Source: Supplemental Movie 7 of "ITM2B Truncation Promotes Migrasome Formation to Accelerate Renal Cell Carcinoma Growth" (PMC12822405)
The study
The authors work with renal cell carcinoma cells and ask what a cleaved form of the transmembrane protein ITM2B does in migrasomes. Migrasomes are vesicular organelles that grow at the ends or intersections of retraction fibres, the thin membrane tethers pulled out behind a migrating cell.

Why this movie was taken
It belongs to a series of live recordings following the N-terminal fragment ITM2B 1-115 in time. Green is GFP fused to this fragment, so it reports where the fragment is; there is no second colour. The cells are most likely human 786-O renal carcinoma cells, used for the paper's other live imaging and grown on fibronectin-coated glass; the text does not name the line for this movie. It is a single panel showing a close-up with retraction fibres. A clock runs from 00:00 to 06:59, probably minutes:seconds, though the unit is not stated. There is no scale bar in the frames seen. The field of view shifts during the recording.

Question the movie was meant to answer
How does the GFP-labelled fragment behave in the region of the retraction fibres over time?

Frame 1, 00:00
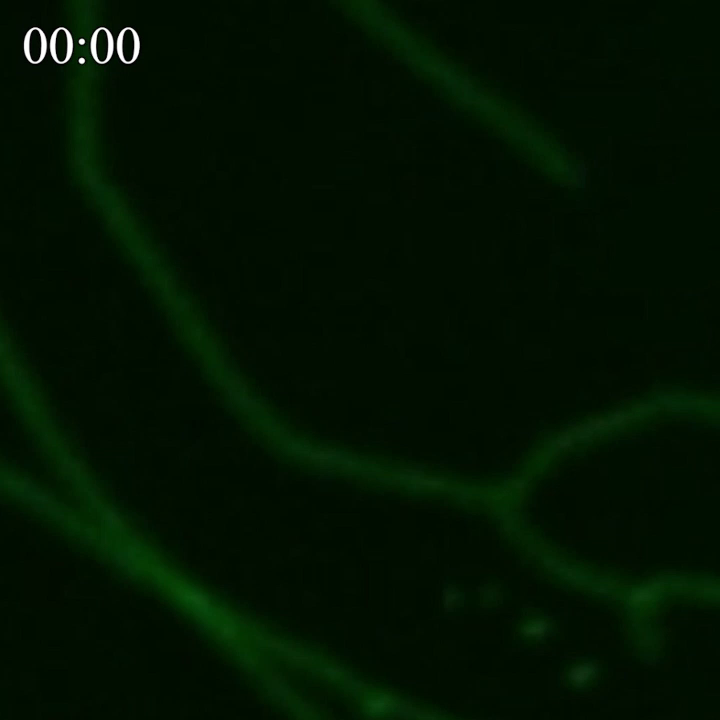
Retraction fibres are thin, actin-containing membrane tubes that stay stuck to the fibronectin as a migrating cell pulls its rear forward. In other cells, migrasomes develop from these tubes at branch points and ends, usually over hours (PMC11473597), as tetraspanins and cholesterol gather into stiff membrane domains and integrins hold the site to the substrate. ITM2B is a single-pass protein with its N-terminus in the cytosol. Residues 1-115 should keep the membrane-spanning segment but lose the BRICHOS domain, so GFP here probably reports fragment held in membrane. The recording asks whether that fragment stays spread along the fibres or gathers where migrasomes could grow.

At the start, the fragment already lines every visible fibre, fairly evenly and dimly, as expected of a protein free to spread through the tube membrane. The fibres branch at Y-shaped junctions, and one ends in a free tip, yet neither the main fork nor that tip carries a rounded, fragment-rich swelling. Signal is stronger where two fibres converge and run together, which probably reflects summed membrane rather than enrichment. A small brighter spot farther along that pair and the short side branch are sites to watch. A few faint puncta lie off the fibres; they could be shed vesicles or membrane remnants left on the substrate.

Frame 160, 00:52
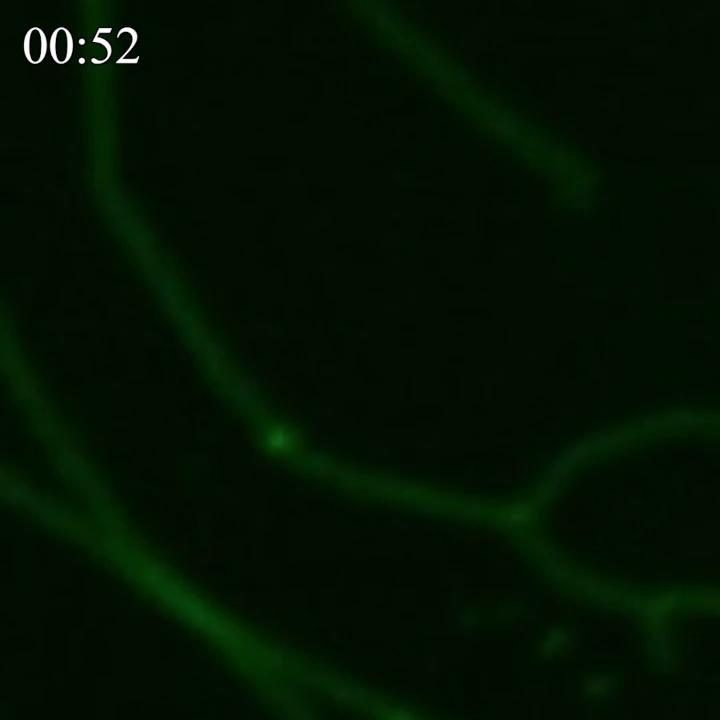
The fragment now also travels in a compact, mobile carrier on the long fibre leading to the fork. It enters from the far end at 00:15, passes the upper bend by 00:16 and nears the lower bend by 00:26. It drifts back toward the upper bend by 00:42, then returns to a place just short of the lower bend and holds there from 00:50 through 00:52. Only one punctum is present at any moment and its path is nearly continuous, so this is most likely a single carrier shuttling. The fibre itself barely changes shape, and these displacements far exceed the drift of the field.

Such mobility means the punctum is not yet an anchored migrasome. It is probably a vesicle inside the tube or a fragment-rich membrane bulge sliding along it. The reversals suggest confined diffusion or flow as readily as motor transport; one myosin on uniformly oriented actin should favour one direction. In NRK cells, small membrane puncta also slide along retraction fibres, and some coalesce into swellings that can mature into migrasomes (PMC9950420), but no swelling forms here. The off-fibre puncta keep their places, supporting substrate-bound remnants.

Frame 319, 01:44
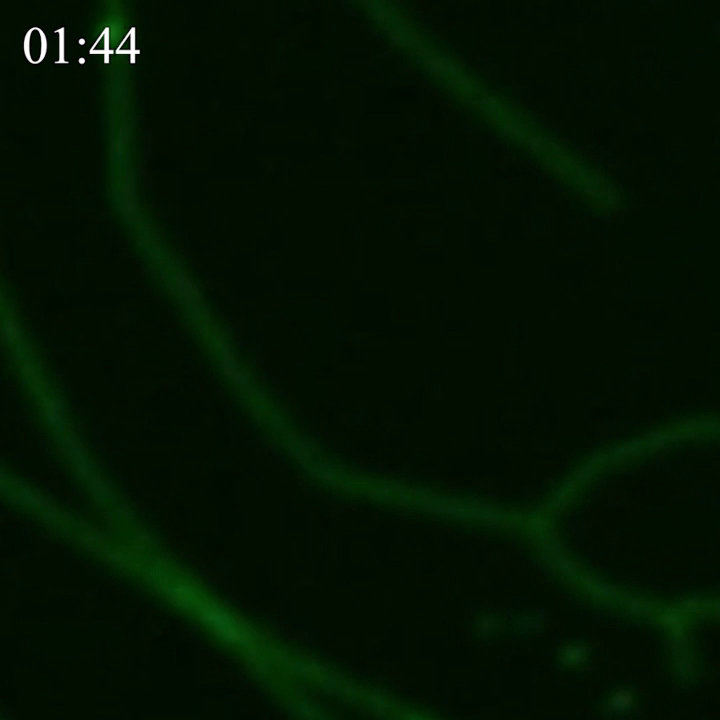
The fragment-rich carrier leaves the visible stretch of fibre instead of settling there, and then hovers at the edge of the field. It stays beside the lower bend for about 15 s, until 01:04. It then runs back, with one brief reversal, to the upper bend by 01:10 and most of the way to the edge by 01:12. From there a punctum comes and goes at the edge, at about 01:18, 01:24, 01:28, 01:39 and 01:43, so the same carrier is probably moving back and forth just out of sight, though another one cannot be excluded.

This weakens the earlier idea of confinement between the two bends. The run of about 8 s would fit motor transport or membrane flow, but the brief reversal and later hovering also suit sliding by chance, and we cannot tell which end leads to the cell body. The bends are probably where adhesions pin the fibre, and may slow a carrier.

The lower bend keeps no bright residue, so the pause did not seed a lasting fragment-rich domain. The fork and free tip still carry no swelling, and the fragment otherwise remains spread along the fibres.

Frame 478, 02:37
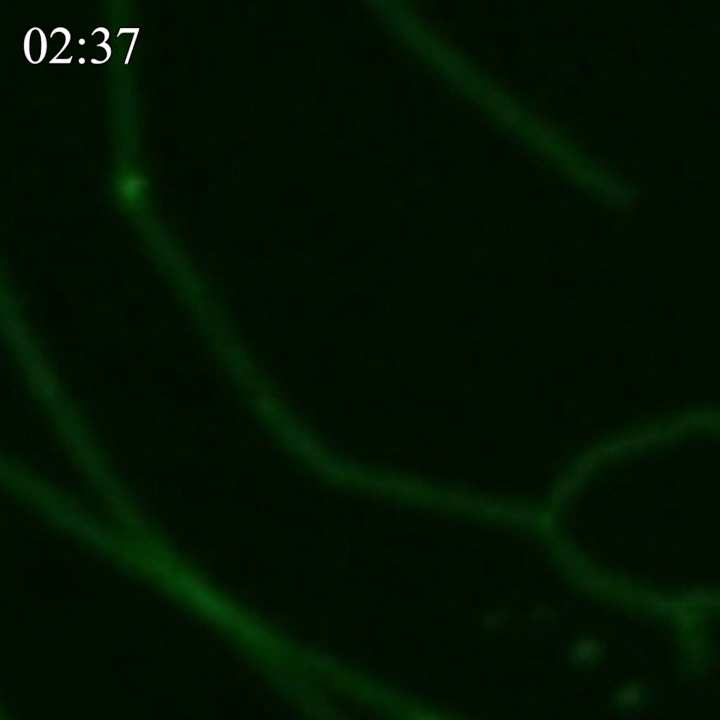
The fragment-rich carrier re-enters along the long fibre and comes to rest at the upper bend. It moves in from the field edge by 01:53, reaches the bend by 02:02, is slightly beyond it toward the fork at 02:11, and has backed up by 02:19. It then keeps nearly the same place relative to the fork through 02:37, its longest sampled stop so far.

This return is less easily explained by steady one-way transport; a back-and-forth slide, by diffusion or shifting membrane flow, fits better. A second carrier arriving by the same route remains possible. The stop at a bend supports, without proving, the guess that an adhesion pins the fibre there and hinders passage, perhaps by pinching or curving the tube.

Capture of this kind could precede migrasome growth, but the punctum does not clearly enlarge or brighten, so it is so far only held. The fragment elsewhere stays spread along the fibres, and the fork and free tip remain unswollen.

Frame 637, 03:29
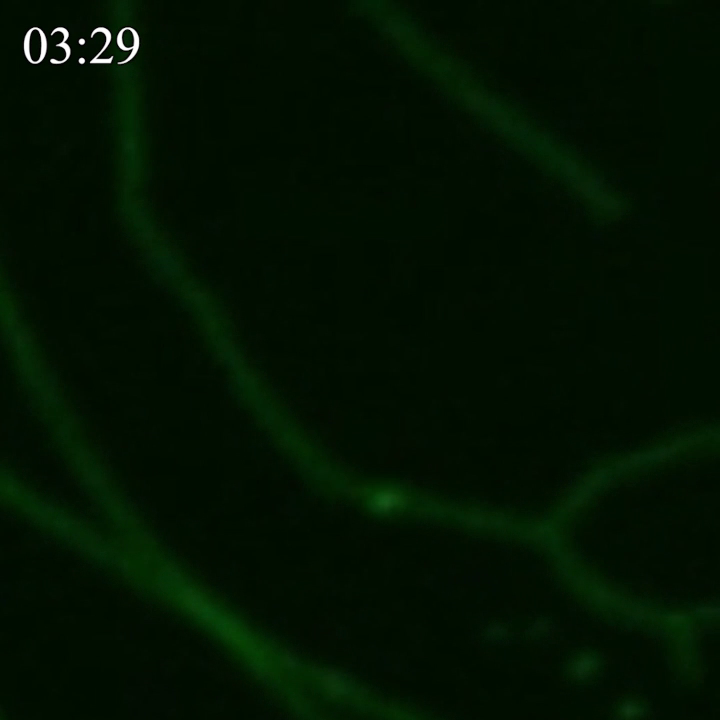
The fragment-rich carrier escapes the upper bend, runs to the lower one and, only at the end of the interval, hops past it toward the fork. It slips away from the fork by 02:40 and wanders near the edge of the field until about 02:55. It then moves back and forth below the upper bend until 03:06, before running to the lower bend between 03:07 and 03:12. Its path is close to continuous, so this is most likely still the same carrier.

At the lower bend it stays for about 16 s, jittering over a short distance. It slips back once at 03:26, returns within a second, and at 03:29 jumps forward onto the stretch leading to the fork. There is no steady creep. Holding, back-slip and sudden release fit a leaky obstacle at the bend, probably local pinning or curvature, though shifting membrane flow would also give such stops and jumps. At 03:29 the punctum looks slightly stretched along the fibre, perhaps because it is deforming inside a narrow tube, or from motion during exposure.

The vacated upper bend keeps no bright residue, and the fork and free tip remain unswollen, so carrier movement has still not produced a visible migrasome.

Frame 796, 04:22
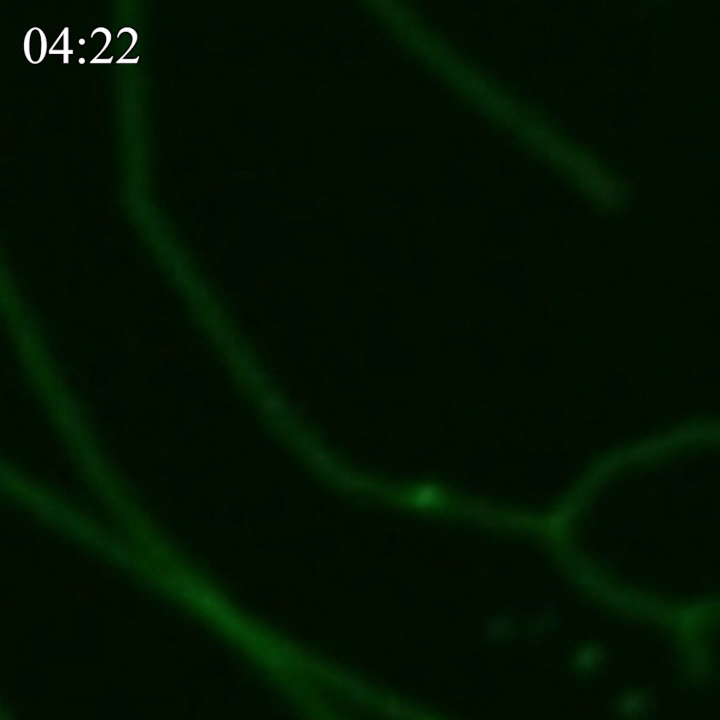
The fragment-rich carrier now stops on the fibre between the lower bend and the fork, its longest and steadiest halt so far. It first moves a little nearer the fork, then slips back to the lower bend by 03:33 and holds there until 03:44. Within the next second it crosses to a point closer to the fork. From 03:45 through 04:22 its distance to the fork hardly changes, so it shares the drift of the field but does not slide along the tube.

Because this stretch is nearly straight, the arrest weakens the idea that visible bends are what hold carriers. The carrier may instead have met an adhesion site or a local membrane barrier that leaves no kink, or be tethered to the actin inside; GFP alone cannot separate these. The backward slip again fits sliding or shifting flow better than steady one-way transport.

Anchoring is one thing a migrasome needs, but growth is missing: the punctum neither clearly enlarges nor steadily brightens over about 37 s. It is a candidate site at most, and the fork and free tip remain unswollen. At 04:10 a bright rounded body shows for a moment between the two branches beyond the fork, off any fibre. It is probably a loose fragment-bearing vesicle drifting through the medium.

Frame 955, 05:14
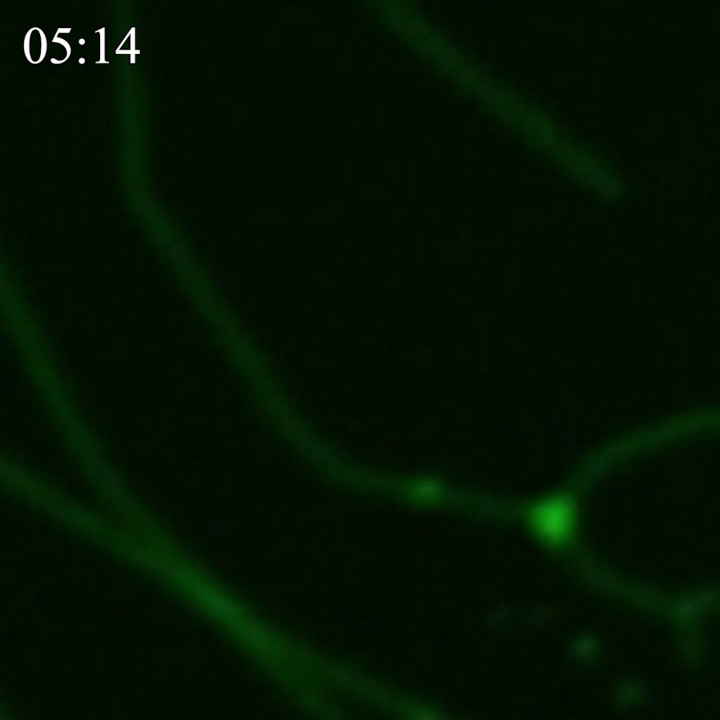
A second, much larger load of fragment-rich membrane now sits at the fork, the first clear swelling at a fibre junction in this movie. The fork is bare at 05:13 and carries a compact bright body at 05:14, so it appeared within about one second. Earlier, a similarly large, brighter body shuttles at the far end of the long fibre. It shows at the field edge at 04:41, advances almost to the upper bend by 04:47, slides back and forth, and is gone by 04:51. No large body is then seen on the long fibre up to 05:13, so that body would have had to cross the whole stretch, past the parked carrier, in about a second.

Delivery through the short branches remains possible. The junction may instead have bulged locally. In other systems a sudden rise in membrane tension inflates three-way tube junctions, within less than a second in pulled membrane tubes and over tens of seconds in hypotonically swollen cells (PMC11900186). Speed alone therefore cannot decide between arrival and local swelling.

The small carrier stays parked throughout, now about 89 s without clear growth. Its coexistence with these larger bodies shows that the fibre network carries more than one fragment-rich body. Junctions are typical migrasome sites, but whether this body is anchored remains untested.

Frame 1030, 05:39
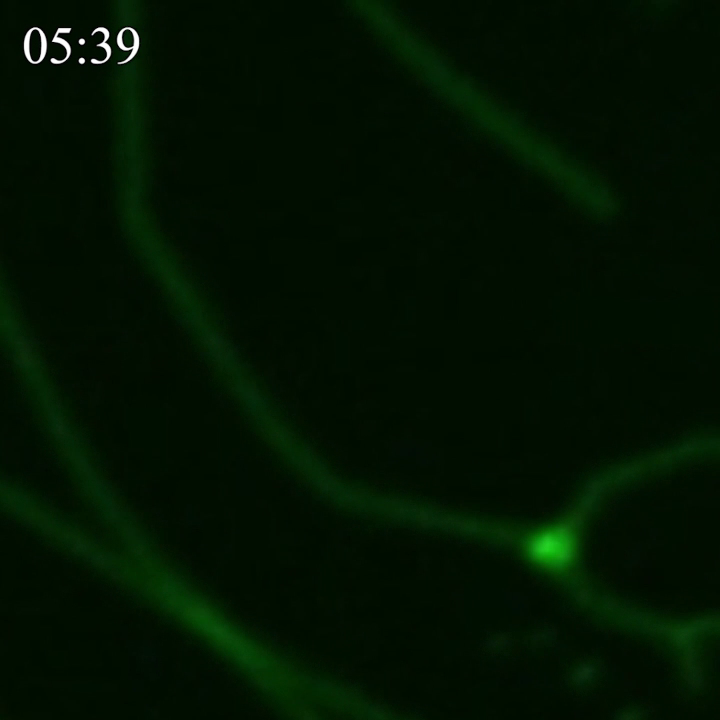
The fork is a place where fragment-rich bodies form or arrive and then vanish, not yet a growing migrasome. The large body of 05:14 shrinks at 05:15 and has gone by 05:16 while the fibres stay in focus, with no departing carrier seen. Such a brief swelling need not mean passage: in NRK cells many early swellings on retraction fibres grow and then shrink back (PMC9950420).

The small carrier, parked for about 95 s, then lets go. It slides toward the fork at 05:20-05:21 and sits on it from 05:22 through 05:30, so its arrest was reversible. From 05:31 the fragment-rich body at the fork widens and brightens without leaving the junction, more than tripling its signal by 05:35, then loses about a third of it by 05:39. The place where the short side branch joins also brightens at 05:31-05:33 and is back to baseline by 05:34.

That side spot could be membrane on its way to the fork, but the fork gains nothing as the spot disappears. Several seconds of continuous widening therefore look more like a junction inflating and partly relaxing around the arrived carrier than one large delivery, though fast traffic between samples is not excluded. Both sites brightening together hints at a shared change, such as tension.

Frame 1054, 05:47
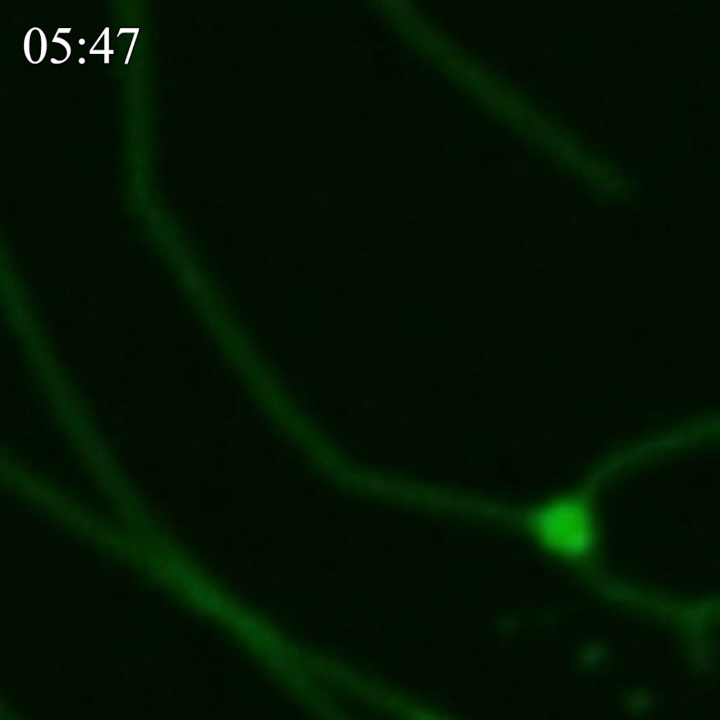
The fork now holds a large fragment-rich body that swells and partly shrinks in place. From 05:39 it enlarges and brightens within about 3 s, widening by roughly two-thirds to its peak at 05:42. It then dims and shrinks by 05:47, still bigger than at the start. At 05:42 its rim outshines its centre, which suggests fragment in the membrane around a lumen, as in a migrasome or large vesicle, though the hollow is faint and brief.

No separate carrier reaches or leaves the fork at one-second sampling, and the side-branch junction stays quiet this time. This is the second rise and fall at the fork in about 16 s, which fits a junction bulge inflating and deflating reversibly better than repeated deliveries. A compact body rotating or flattening, or a small shift in focus while the fibres stay sharp, could contribute. The rounded body becomes more angular as it shrinks, probably drawn toward the three tubes by their tension. Some swelling has stayed on the junction since 05:31: retention, but not yet sustained growth.

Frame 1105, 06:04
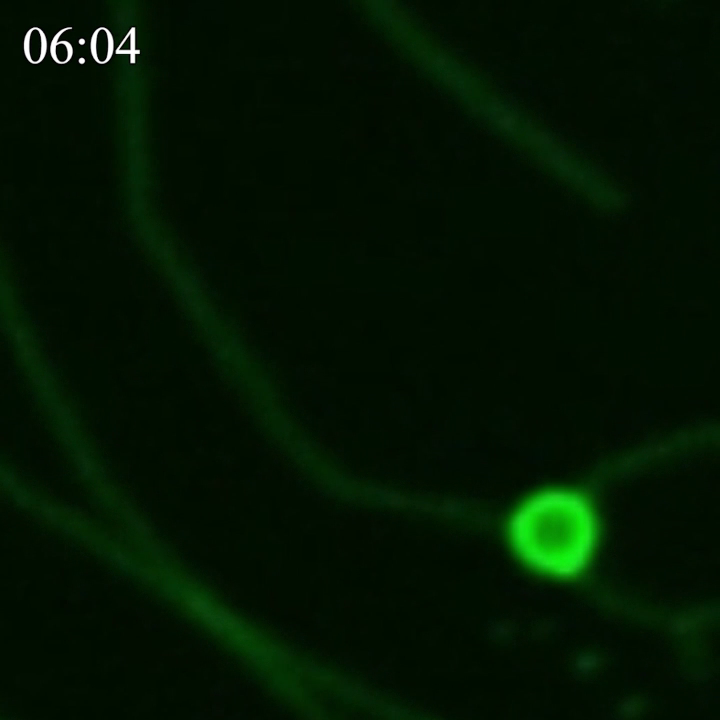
The fork now carries a large, hollow vesicle with the architecture of a migrasome: the fragment forms a bright closed rim around a dimmer interior, so it sits mainly in the bounding membrane. The body first dwindles from 05:47 until about 05:53, when only a spot about as bright as the small carrier is left on the junction. At 05:54 the side-branch junction flashes once more, and the fork body re-inflates from that moment, becoming round by about 05:58 and widening steadily through 06:04. Its apparent diameter almost doubles between 05:55 and 06:04, to about three or four apparent fibre widths.

Swelling this fast needs fluid and much extra membrane. It is much quicker than the slow development usual for migrasomes, but bulges at fibre junctions in hypotonically swollen cells also arise within tens of seconds (PMC11900186). The two short branches beside the fork dim by about a third as the vesicle grows, while the free-ended fibre and the off-fibre puncta do not dim. Membrane drawn from the adjoining fibres would fit this. A shift in focus up to the equator of an already tall vesicle is therefore less likely, though a local height difference is not excluded. The earlier rises and falls at the fork were probably the same site bulging and relaxing.

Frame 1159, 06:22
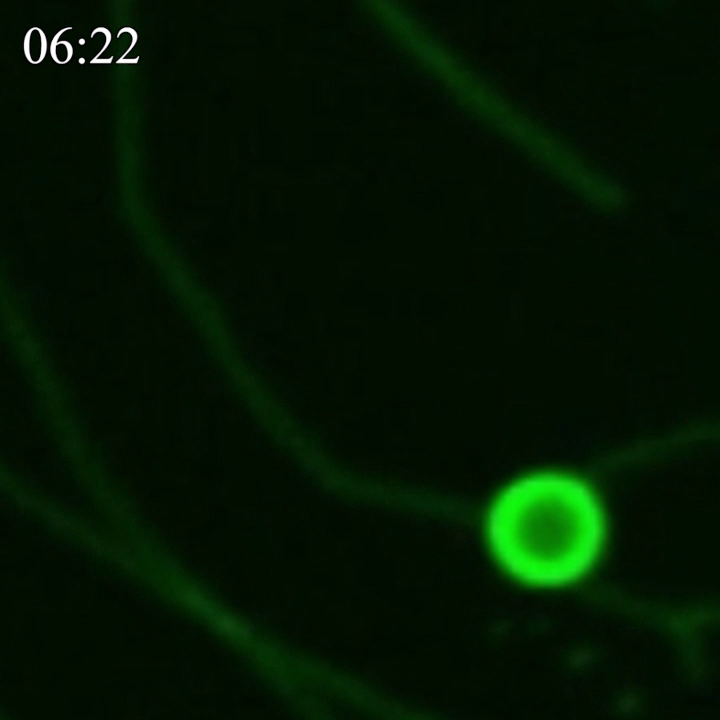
The vesicle at the fork is now growing while anchored, the most migrasome-like behaviour so far. Its apparent diameter rises by roughly a third in 18 s, mostly before 06:10 and after 06:16 with a slower stretch between, and it never leaves the junction. If it is near-spherical, its surface has grown by about three-quarters and its volume has more than doubled, so it needs both membrane and fluid. The fragment-rich rim stays bright as it widens, so stretching or water entry alone is unlikely, although detector saturation could hide some dilution. No carrier arrives, and membrane may be flowing in through the fibres.

The fibres stay about as sharp as at 06:04, and the off-fibre puncta keep their brightness, so focus does not explain this phase. The two separate fibres of the converging pair, which do not visibly join this vesicle, dim by about a quarter or more by 06:20, while the free-ended fibre stays brighter than before. The dimming is therefore wider than the vesicle's own fibres; tubes thinning as their tension rises would look like this, but that is a guess. The corners pointing toward the fibres round off, probably because the vesicle's own tension or internal pressure now outweighs their pull.

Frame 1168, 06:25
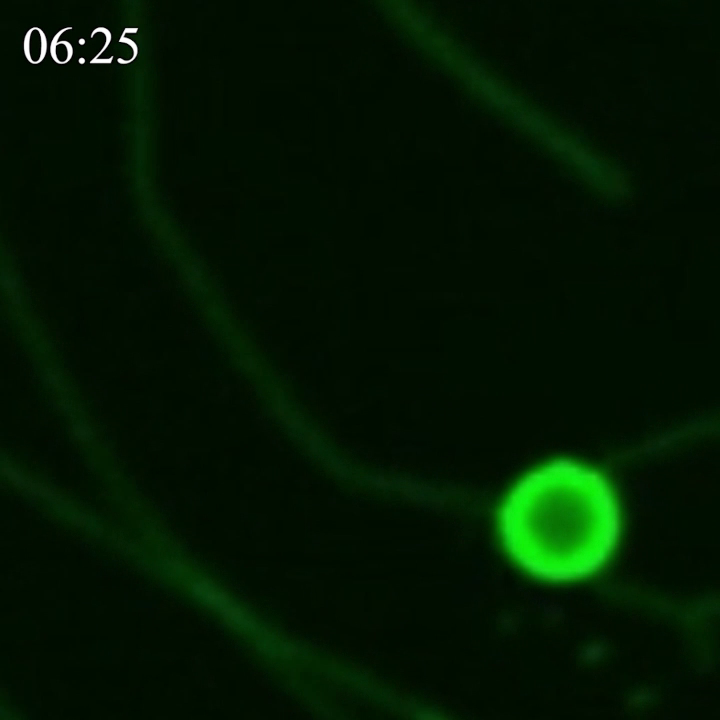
The vesicle stays anchored at the fork and probably keeps growing, though only slightly. Its apparent diameter rises by about 5% in 3 s, mainly after 06:23, broadly in line with its recent average rate but close to the frame-to-frame variation. It shares the drift of its fibres, so the attachment holds, and no carrier arrives.

The rim stays bright and the interior much dimmer. If the vesicle is a bulge of the fibre's own membrane, its inside is cytosol, where the fragment's N-terminal GFP should face. A freely soluble fragment would fill that space, so the ring supports membrane anchoring. The residual inner signal is probably blur from membrane above and below.

Slight corners appear at 06:23 and 06:25 in different places, neither clearly aligned with a fibre. They may be brief shape fluctuations or motion during scanning, so my earlier inference that tension had rounded the vesicle remains tentative.

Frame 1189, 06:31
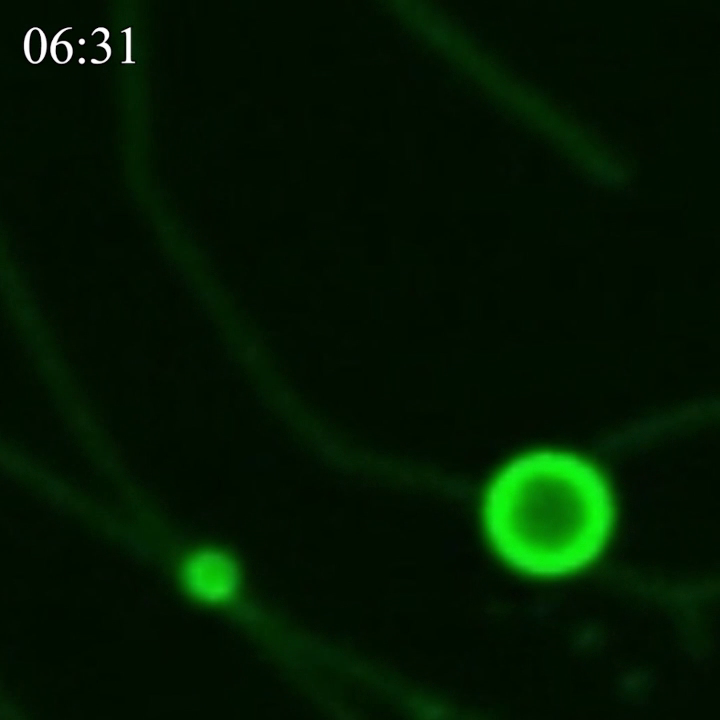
A second fragment-rich swelling now forms on the stretch where two retraction fibres converge and run together, where the signal was already strongest at the start. It appears as a faint knot at 06:26, then widens and brightens at almost the same place through 06:31, fastest before 06:28. No carrier is seen arriving despite samples about 1 s apart, so the fragment and membrane are probably gathering from the fibres themselves, although delivery between samples or a vesicle settling from above could look similar. The two fibres feeding this stretch had already dimmed before the knot appeared, so it arises on a network that was already changing.

The fork vesicle stays sharp and attached and widens by roughly 6%, so a shift in focus of the whole field cannot explain the new body. Rapid local swelling at the fork becomes more plausible too. Fibre meeting points seem favoured, as expected for migrasomes; in hypotonically swollen cells more than four in five bulges also form at junctions (PMC11900186). Growth at two sites could therefore reflect a shared rise in tension, an osmotic change or light stress. The new body shows no clear lumen yet.

